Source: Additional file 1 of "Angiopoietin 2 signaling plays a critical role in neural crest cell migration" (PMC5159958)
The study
The authors image neural crest and endothelial cells together in the heads of living quail embryos, and raise or lower angiopoietin 2 (a secreted vascular factor) in the neural crest to test what it does in cell migration.

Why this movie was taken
It is part of the basic description, an overview of the hindbrain region from rhombomere 3 to 7, with no angiopoietin 2 manipulation mentioned. Explanted whole Tie1:H2B-YFP transgenic quail embryo, confocal time-lapse, single panel. Green: endothelial cell nuclei. Magenta: DiI, a membrane dye applied to the premigratory neural crest. Printed labels: R4 and R6 (rhombomere levels), OV (otic vesicle), neural tube, BA2 (second branchial arch), dorsal aorta (green dotted lines); coloured arrows are added annotations. Starts at roughly stage HH11, when some neural crest cells have already left the neural tube. Methods give one z-stack every 8 min; the printed clock runs 0:00:00 to 0:10:09, apparently days:hours:minutes (about 10 h). Scale bar 30 µm.

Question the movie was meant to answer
How do neural crest and endothelial cells each move over time, and where are they relative to each other at different levels of the head?

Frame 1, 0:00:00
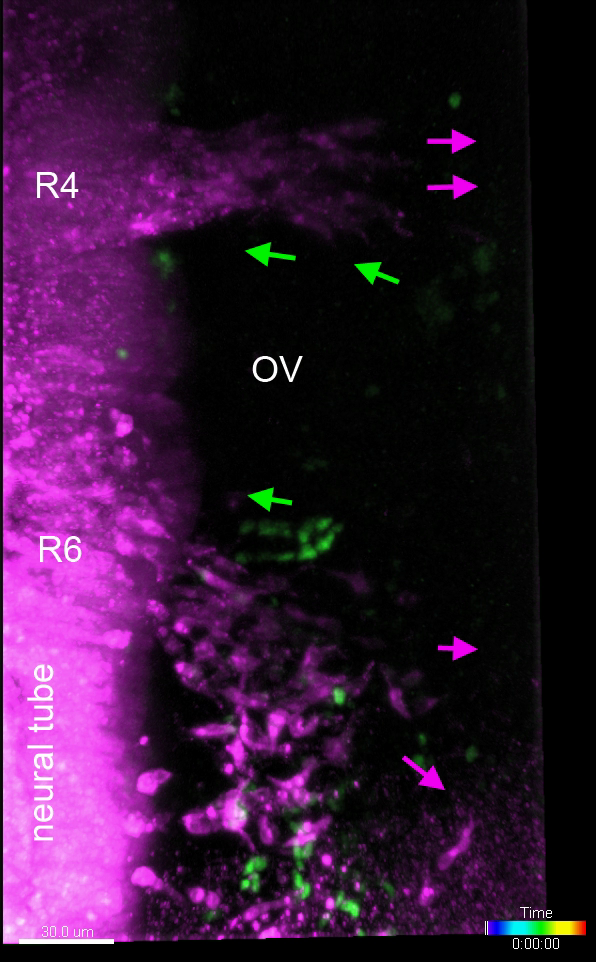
Two migratory populations are building the head beside the hindbrain. Neural crest cells leave the dorsal neural tube, and in birds generally they travel in streams beside r4 and r6, skirting the otic vesicle to supply the branchial arches with skeletal, neural and glial cells. Endothelial cells come from mesoderm and assemble into vessels. DiI outlines crest membranes, while Tie1:H2B-YFP marks only endothelial nuclei, so endothelial protrusions are invisible. The movie asks whether either population leads or follows the other, and whether this differs between head levels; the added arrows predict crest moving outward and endothelium moving toward the neural tube.

Crest emigration is already under way. The r4 stream extends toward the second arch as a cohesive band of elongated cells, with almost no endothelial nuclei inside it. Beside the otic vesicle, labelled crest is nearly absent, consistent with a crest-free zone. From r6 caudally, the crest is looser: elongated and branched cells lie well out from the tube, while rounder ones at its margin have probably just emerged. Endothelial nuclei line up behind the otic vesicle, probably in a forming vessel, and more caudally they intermingle with crest, although overlap in a projected stack does not prove contact.

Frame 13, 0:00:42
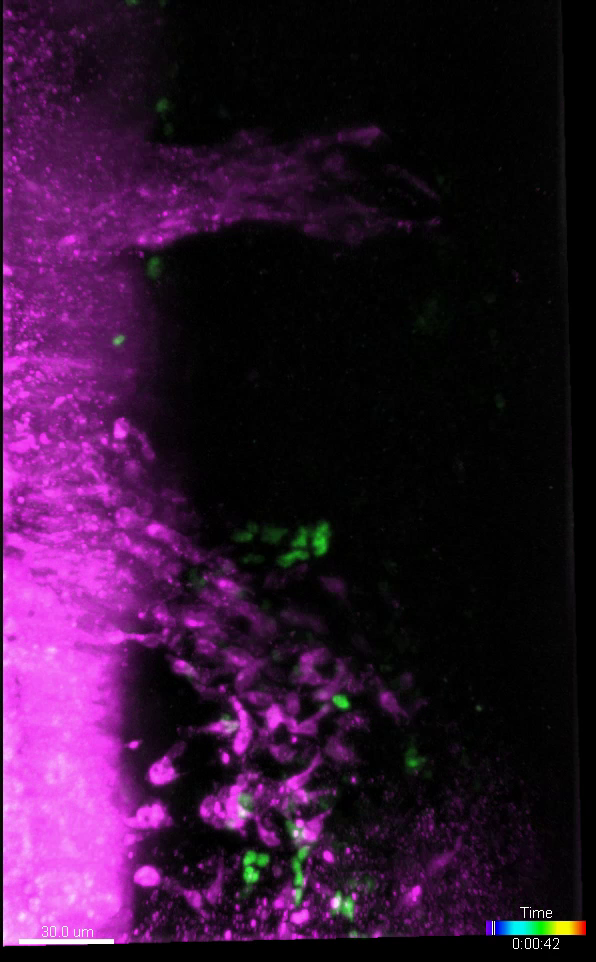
Neural crest cells keep streaming outward over these 42 minutes, while most endothelial cells hold their positions. The leading r4 cells extend thin processes roughly 10 µm farther toward the second arch, and the stream keeps its width of about 30 µm and stays cohesive, with no endothelial nuclei clearly leading it; only dim, probably deeper nuclei lie ahead of it. Small tissue shifts make that distance approximate.

Around r6, elongated crest cells now form a more continuous diagonal band from the tube into the looser population, skirting the otic vesicle. This probably reflects continued emigration and crest steering around the vesicle. Farther out, cells reshape more than they advance: one lateral cell shortens its processes without clear net outward movement, as mesenchymal cells often do when testing their surroundings.

Endothelial nuclei behind the otic vesicle rearrange locally while their double row persists, consistent with a forming vessel. Their medial shift, about 3 µm, is too small to establish migration toward the tube. Endothelial nuclei among the caudal crest also remain nearby, so neither population is clearly leading the other here yet.

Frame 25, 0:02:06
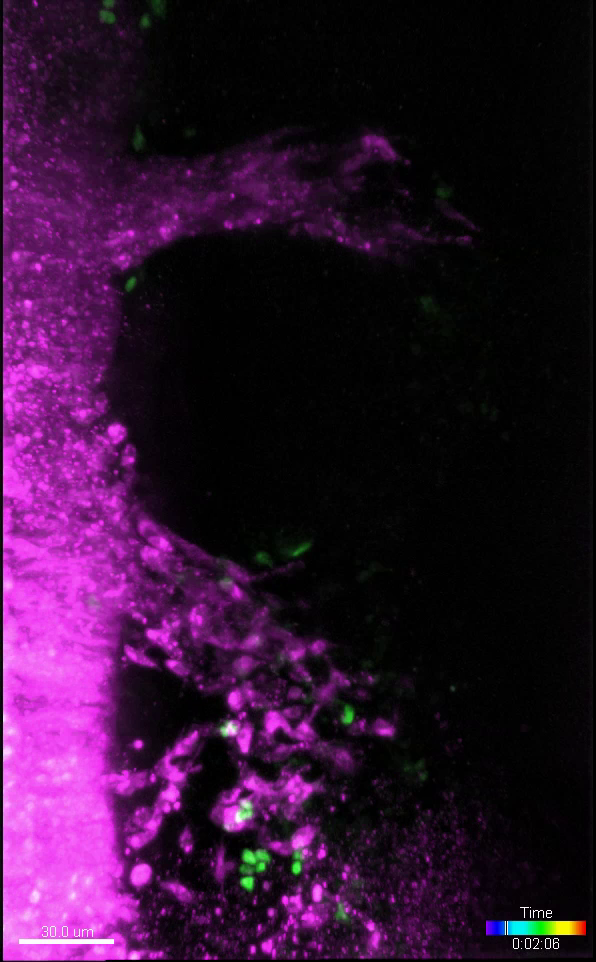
Neural crest cells at the tube margin behind r6 switch from rounded to migratory shapes. The compact cells there extend processes and elongate, then line up as a short chain reaching toward crest already farther out. This supports the earlier view that they had recently emerged; guidance by contact between neighbours is a plausible explanation. One more caudal cell stays round, so the switch is not synchronous. The r6 crest now follows the otic vesicle's border sharply, probably steered by inhibitory cues and the growing vesicle itself.

The r4 stream advances modestly, by about 10 µm, with its front splaying into separate processes but staying joined behind.

Endothelial nuclei behind the vesicle gradually thin from a double row to a few along the crest's edge. Nuclei among the caudal crest dim over the same period, so the imaged depth is probably drifting, and neither dispersal nor loss of the forming vessel can be inferred. Caudal endothelial nuclei mostly hold position while crest cells reshape around them, so neither population clearly leads.

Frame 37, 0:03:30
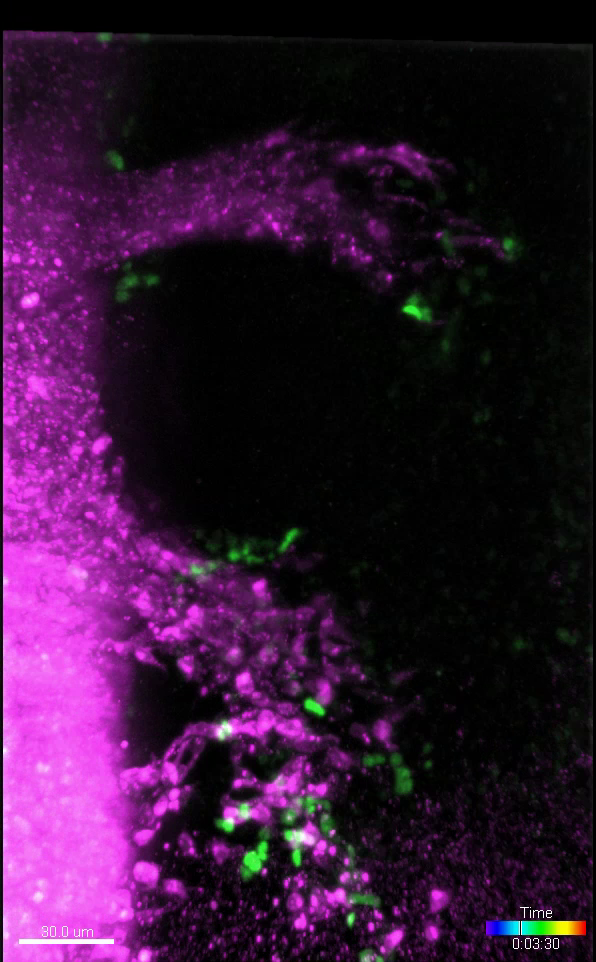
One endothelial cell now migrates toward the neural tube within the caudal crest, while crest cells arrange themselves into a longer chain. Its bright nucleus moves steadily about 10 µm medially and reorients, while a neighbouring endothelial nucleus at the chain's bend hardly moves, so this is not simply tissue shift. Opposing movements therefore share this territory.

Behind r6, separate crest clusters align into an arch from the tube margin past that stationary nucleus and outward. Contact guidance between crest cells could do this; whether the endothelial cell anchors the chain is unknown.

Endothelial nuclei appear abruptly and simultaneously behind the otic vesicle, around the r4 front and caudally, which points to a shifted imaging depth rather than arrival. The double row behind the vesicle returns in nearly its old place, so it had left view rather than dispersed, which supports a forming vessel. At r4, crest processes now reach endothelial nuclei lying ahead of the stream, whose interior stays nearly free of them.

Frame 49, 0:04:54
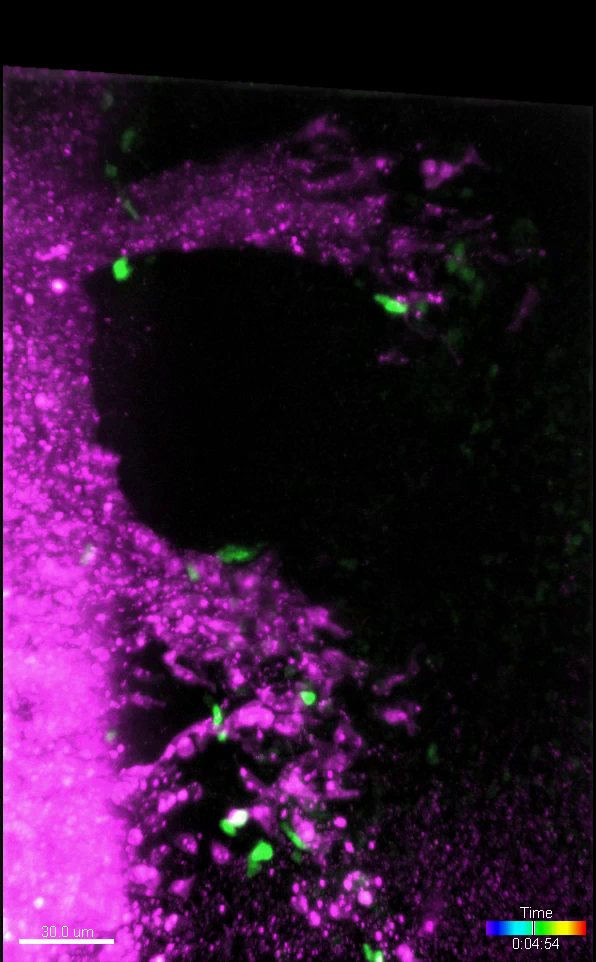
Endothelial cells now migrate on both sides of the r4 crest, and one enters its base. Beside the hindbrain, a nucleus leaves the stream's rostral edge at about 0:04:19, moves roughly 10 µm caudally and is drawn out into a rod about 7 by 2 µm midway across by 0:04:54. It is probably squeezing between or just beneath crest cells. On the caudal edge, near the stream's front, another bright nucleus advances about 8 µm toward the tube, opposite to the crest.

The r4 front loosens: individual crest cells separate beyond the cohesive trunk, one of them shortening its processes, probably as the group disperses into arch mesenchyme.

Behind r6, looped crest strands tighten into one nearly straight chain, probably as linked cells align and pull along one another. Just rostral to it, a compact crest cell near the tube stretches into a spindle, then becomes irregular: another unsynchronised switch to migratory shape.

The endothelial nucleus at the chain's bend stays compact for about an hour, then resolves into two small bodies; division or squeezing could explain this. The bright nucleus lateral to it slows and rounds up. Dimmer nuclei fade caudally and behind the vesicle, perhaps from another depth shift, so endothelial loss cannot be inferred.

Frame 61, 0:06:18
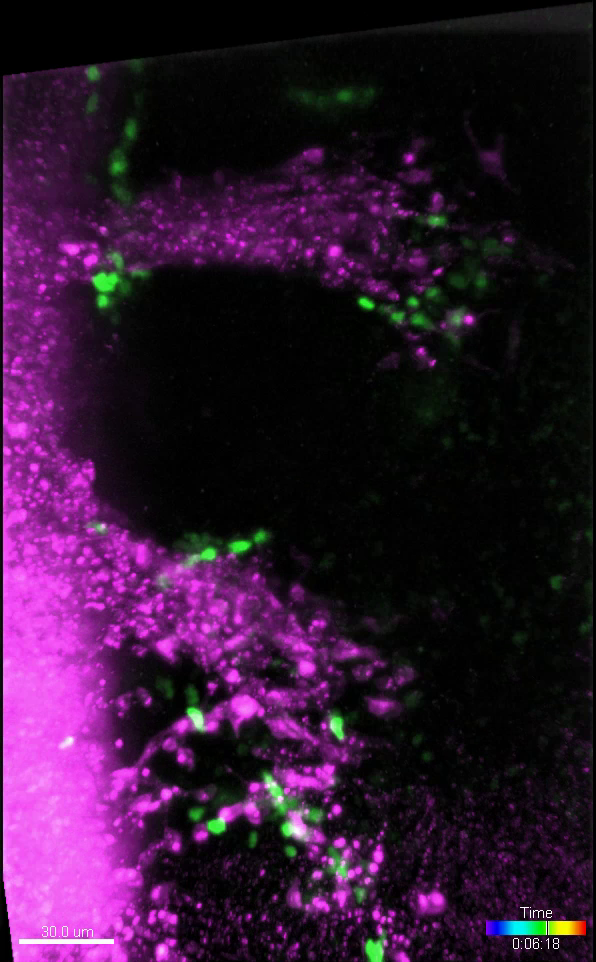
Endothelial cells rearrange more than the crest streams advance, and they do not share one heading. The nucleus crossing the base of the r4 stream covers its last 15 µm in about 20 minutes, reaches the caudal edge by about 0:05:15, rounds up and joins a growing cluster between hindbrain and otic vesicle. A second, dimmer nucleus follows a similar path more slowly. The crest trunk is therefore not closed to endothelium at its base, although projection cannot separate passage through it from passage beneath. Near the front, the lateral group separates into two nuclei, and the leading one moves another 8 µm or so toward the tube before stopping.

Caudally, the endothelial nucleus that had been migrating medially reverses at about 0:05:08, then moves over 10 µm outward and caudally, while the one on the crest chain edges toward the tube. Their separation argues against simple tissue drift. The two bodies on the chain soon resolve back into one elongated nucleus, so squeezing or overlap is likelier than division.

Behind the vesicle, nuclei line up along the crest's edge, probably a vessel assembling, although an early depth shift revealed some of them. Separate crest cells mix with endothelial nuclei at the r4 front. One outlying crest cell extends long processes, then retracts them, probably exploring. The r6 crest chain persists, so its route appears stable.

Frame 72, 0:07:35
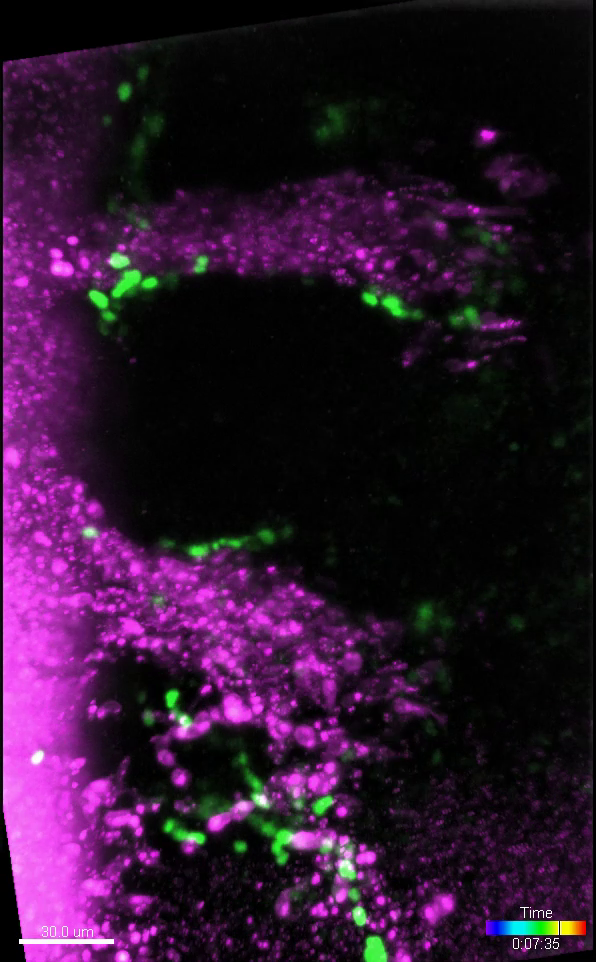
Endothelial cells are assembling into a more connected network around and within the crest. A compact cluster between hindbrain and otic vesicle spreads roughly 20 µm outward into a row along the r4 stream's caudal edge, while nuclei farther out join into a second short row. Both probably line a forming vessel around the vesicle; the row behind it also lengthens.

In the caudal crest, the endothelial nucleus that reversed earlier travels over 20 µm caudally, fastest at first, reaching the diagonal strand. Nuclei also line up end to end farther caudally, as expected for cord formation. On the crest chain, two bodies repeatedly separate and touch, so the single nucleus described earlier was probably two neighbours.

At r4, frontal crest cells become slender and parallel, pointing outward with modest advance; beyond the stream's base, where dim nuclei overlap its rostral margin, endothelial nuclei stay at the trunk's edges and front. The crest chain behind r6 loses its visible link to the tube late on, so it is less stable than I suggested, through tail retraction or a depth change.

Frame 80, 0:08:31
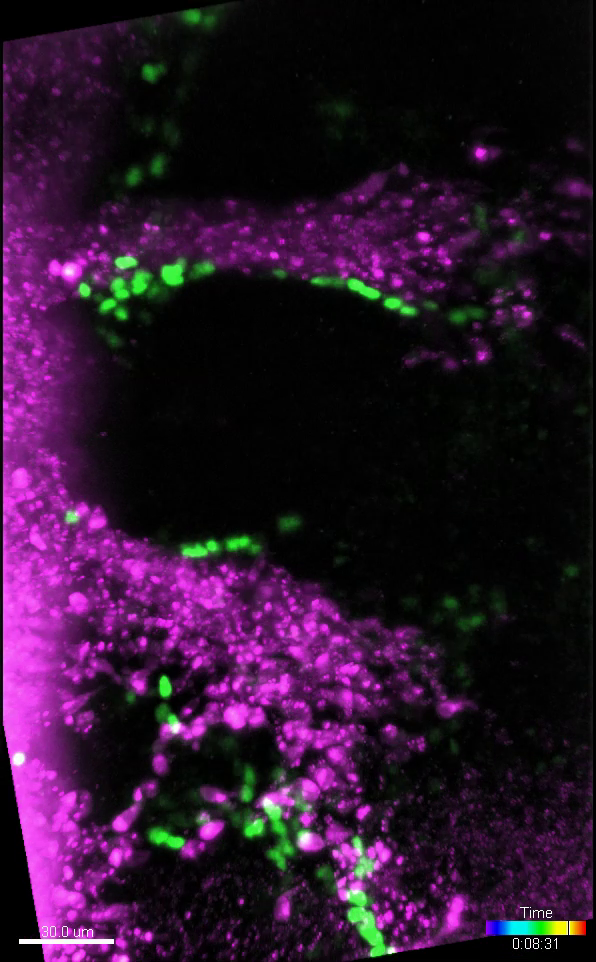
Endothelial cells are joining into one cord along the caudal edge of the r4 crest stream, and the lateral row does most of the moving. From a packed group it draws out into a single file whose medial end advances about 16 µm toward the tube, opposite to the crest, with one faint nucleus ahead of it. The medial cluster fills in behind its outermost nuclei, which gain only about 2 µm. Apart from the faint nucleus, the gap narrows from roughly 50 µm to 30 µm. This gradual advance favours migration, though nuclei may also be entering the imaged depth. The crest trunk and otic vesicle probably confine this cord, and beyond its base the trunk stays free of endothelial nuclei.

Ahead of r4, an outlying crest cell or small group advances steadily by about 20 µm while a bright neighbour barely moves outward, so this is genuine migration. The slender front cells become shorter and scattered, consistent with dispersal into the arch.

Caudally, crest cells elongate and line up between the chain's bend and a more caudal part of the tube margin, probably building a new link. The two endothelial nuclei at the bend come side by side, then separate, supporting two neighbouring cells. The lateral endothelial nucleus appears to merge into the diagonal strand.

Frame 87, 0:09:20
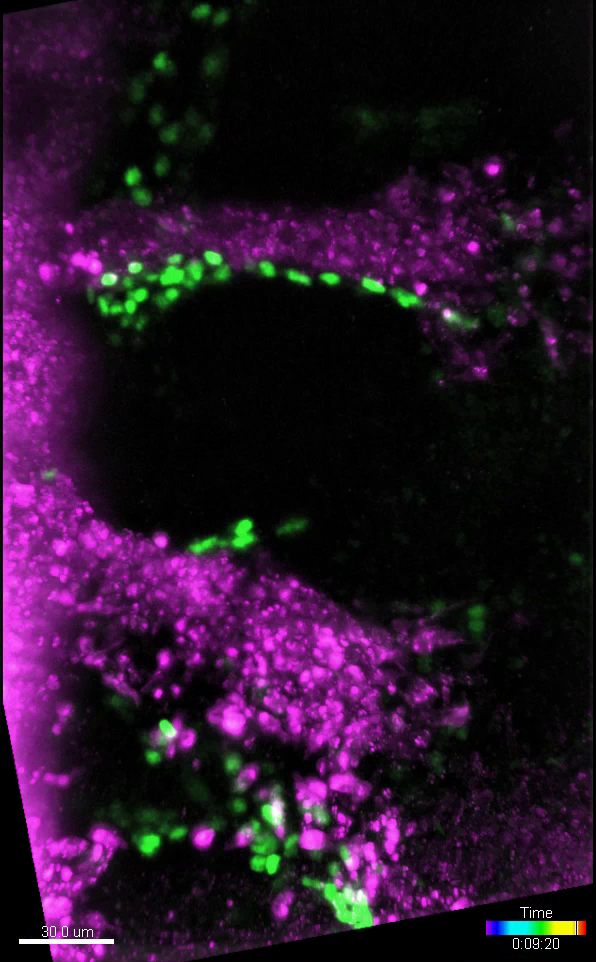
Endothelial cells now nearly complete the cord along the caudal edge of the r4 crest stream. The gap that was about 30 µm shrinks to roughly 5 µm, no wider than the spaces within the file. The lateral nuclei, previously packed end to end, space out into a single file; its bright leading nucleus moves about 15 µm toward the tube, while the medial cluster extends only about 5 µm outward. Migration from the lateral side therefore does most of the closing. Nuclei rostral to r4 become gradually more numerous, through arrival or a change of depth. Beyond its base, the stream's interior stays free of them.

Caudally, the crest link I thought was being built to the tube fails within about half an hour. Its cells pull apart, some rounding up beside the tube, and the group at the bend also separates from the main r6 crest. Such contacts are probably transient, made and broken as cells extend and retract.

The two endothelial nuclei at the bend move about 10 µm or more caudally and stay with this small crest group, while the adjacent r6 crest barely shifts. They may move together, but neither clearly leads.

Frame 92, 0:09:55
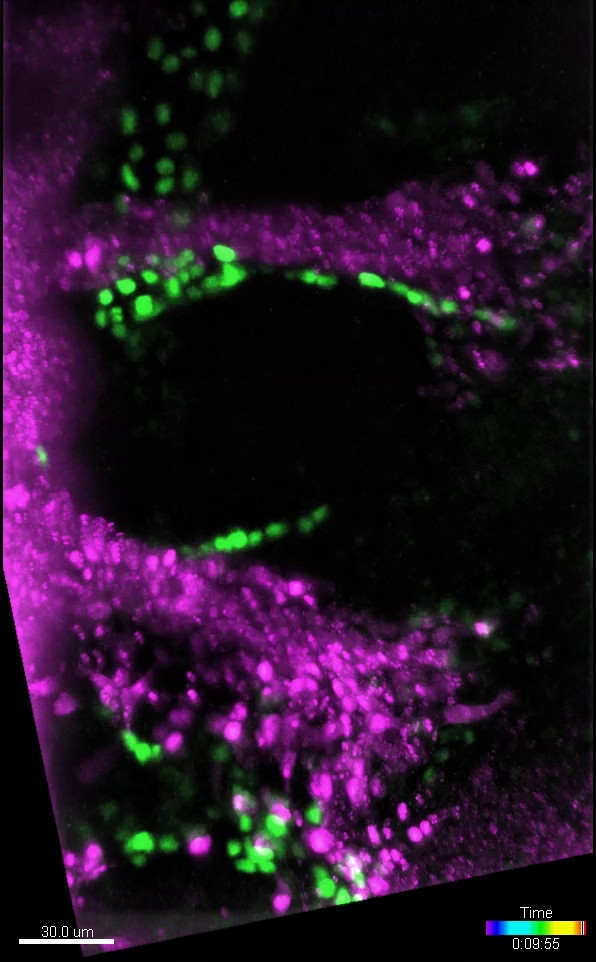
Endothelial cells leave the lateral file beside r4 and join the medial cluster, so the cord closes and then reopens behind them. The file meets the cluster at about 0:09:34. Its two leading nuclei then keep moving toward the tube, roughly 10 to 20 µm over the 35 minutes, and merge with the cluster by 0:09:55, leaving a gap of about 16 µm. A bright nucleus midway along the file stays put, so this is migration rather than drift. At its other end, the file reaches roughly 10 µm farther among the frontal crest cells. Nuclei rostral to r4 now reach the stream's edge, but depth may contribute.

Behind the otic vesicle, a separate lateral nucleus and the medial group become one nearly continuous file along the crest's edge, probably by cells spreading out within a forming vessel.

A bright crest cell at the r4 front advances about 10 µm.

Caudally, the endothelial pair near the former bend lines up with a third, dimmer nucleus, and the row edges toward the tube. Nearby crest cells draw in their strands, cluster, then extend processes, one toward this row. That suggests new contact, but membrane-level contact cannot be seen.

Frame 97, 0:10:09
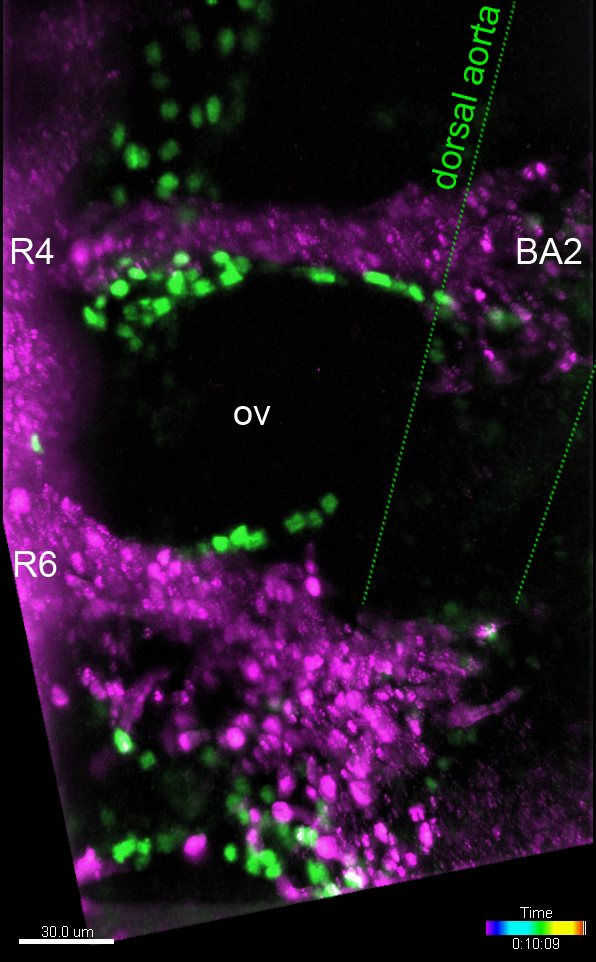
Endothelial cells are still rearranging inside their cords, so these early vessels are not yet fixed. Behind the otic vesicle, the file I called nearly continuous splits: three lateral nuclei separate from the medial group by 0:10:09 and the gap widens by 0:10:23, before the movie returns to this annotated moment. Because Tie1:H2B-YFP marks only nuclei, the cells may still be joined across it. Caudally, the three-nucleus row I described also breaks up within minutes. Its bright nucleus elongates toward a crest cluster and overlaps it in projection, while a dimmer one stays behind.

At the edge of the r6 crest, one cell briefly extends a process toward the lateral nuclei, then withdraws it, probably exploring.

The authors' labels show the r4 crest front crossing the dorsal aorta's level into BA2. Few nuclei appear there, probably because the aorta lies deeper. Overall, endothelium borders the r4 stream but mixes with caudal crest, and neither population consistently leads.

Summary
Neural crest leaves the hindbrain in streams while endothelial cells assemble vessels around and among it. At 0:00:00 the r4 stream was already a cohesive band, and crest behind r6 was loose and elongated. By 0:10:09 the r4 stream had roughly doubled its reach from the tube. Its front splayed from about 0:02:06, released separate cells by about 0:04:12 and dispersed into BA2, while its trunk stayed nearly free of endothelial nuclei except at its base. Behind r6, crest skirted the otic vesicle and became dense. More caudally, crest chains formed (0:02:06–0:04:54) and later broke (0:07:35–0:09:20).

Endothelial cells moved more intermittently. Two nuclei crossed the base of the r4 stream from rostral to caudal (about 0:04:19–0:06:11), and at least one joined a medial cluster there. A lateral row then extended toward this cluster along the stream's caudal edge and met it at about 0:09:34; its leading cells joined the cluster, leaving a gap of about 16 µm by 0:09:55. A shorter file along the r6 crest edge lengthened, then split. Caudally, endothelial nuclei stayed mixed with crest. Depth shifts explain some sudden appearances (0:02:27, 0:05:08), and nuclei alone cannot show whether lumens or continuous vessels formed.

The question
Partly answered. Crest moves mainly outward: the r4 stream shows this clearly (0:00:00 to 0:10:09), r6 less so. Endothelial movement is mixed. The lateral row beside r4 moves toward the tube, opposite to crest (0:03:30–0:05:36, 0:07:35–0:09:55). Nuclei at the stream's base move caudally across it, and the medial cluster spreads outward, mainly before 0:07:35. One caudal nucleus moved medially, reversed at about 0:05:08, then moved outward and caudally.

Position depends on level: endothelium borders the r4 trunk, crosses its base and mixes with crest at its front, lines the r6 crest beside the otic vesicle, and intermingles with crest caudally. At r4, crest occupies the route before the endothelial file does. Elsewhere neither consistently leads. Depth changes, projection and unlabelled crest limit tracking.

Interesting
1. The endothelial file beside r4 builds in the narrow space between crest and otic vesicle, mostly from its lateral end, while other cells reach the medial cluster across the stream's base, one with its nucleus drawn into a rod. Crest may restrict endothelium without fully excluding it, or the cells may pass beneath. The paths are fairly certain, the cause unknown. Test: ablate r4 crest or the vesicle, and track endothelial cells in depth with a membrane reporter.

2. Caudal crest chains make and lose links to the tube within hours, with endothelial nuclei near one bend. Chains may be exploratory contacts, and endothelium may anchor them. I am moderately sure of the breakage, less of anchoring because of depth changes. Test: deeper, faster stacks with both membranes labelled, then laser removal of the bend's endothelial cells.

3. Crest behind r6 gradually changes from elongated, branched cells to rounder, densely packed and punctate ones by 0:09:20. This could mean crowding or early condensation, but also imaging stress or DiI internalised into puncta. Confidence in the cause is low. Test: electroporated membrane-GFP, unimaged controls, and stains for cell death and early neuronal markers.

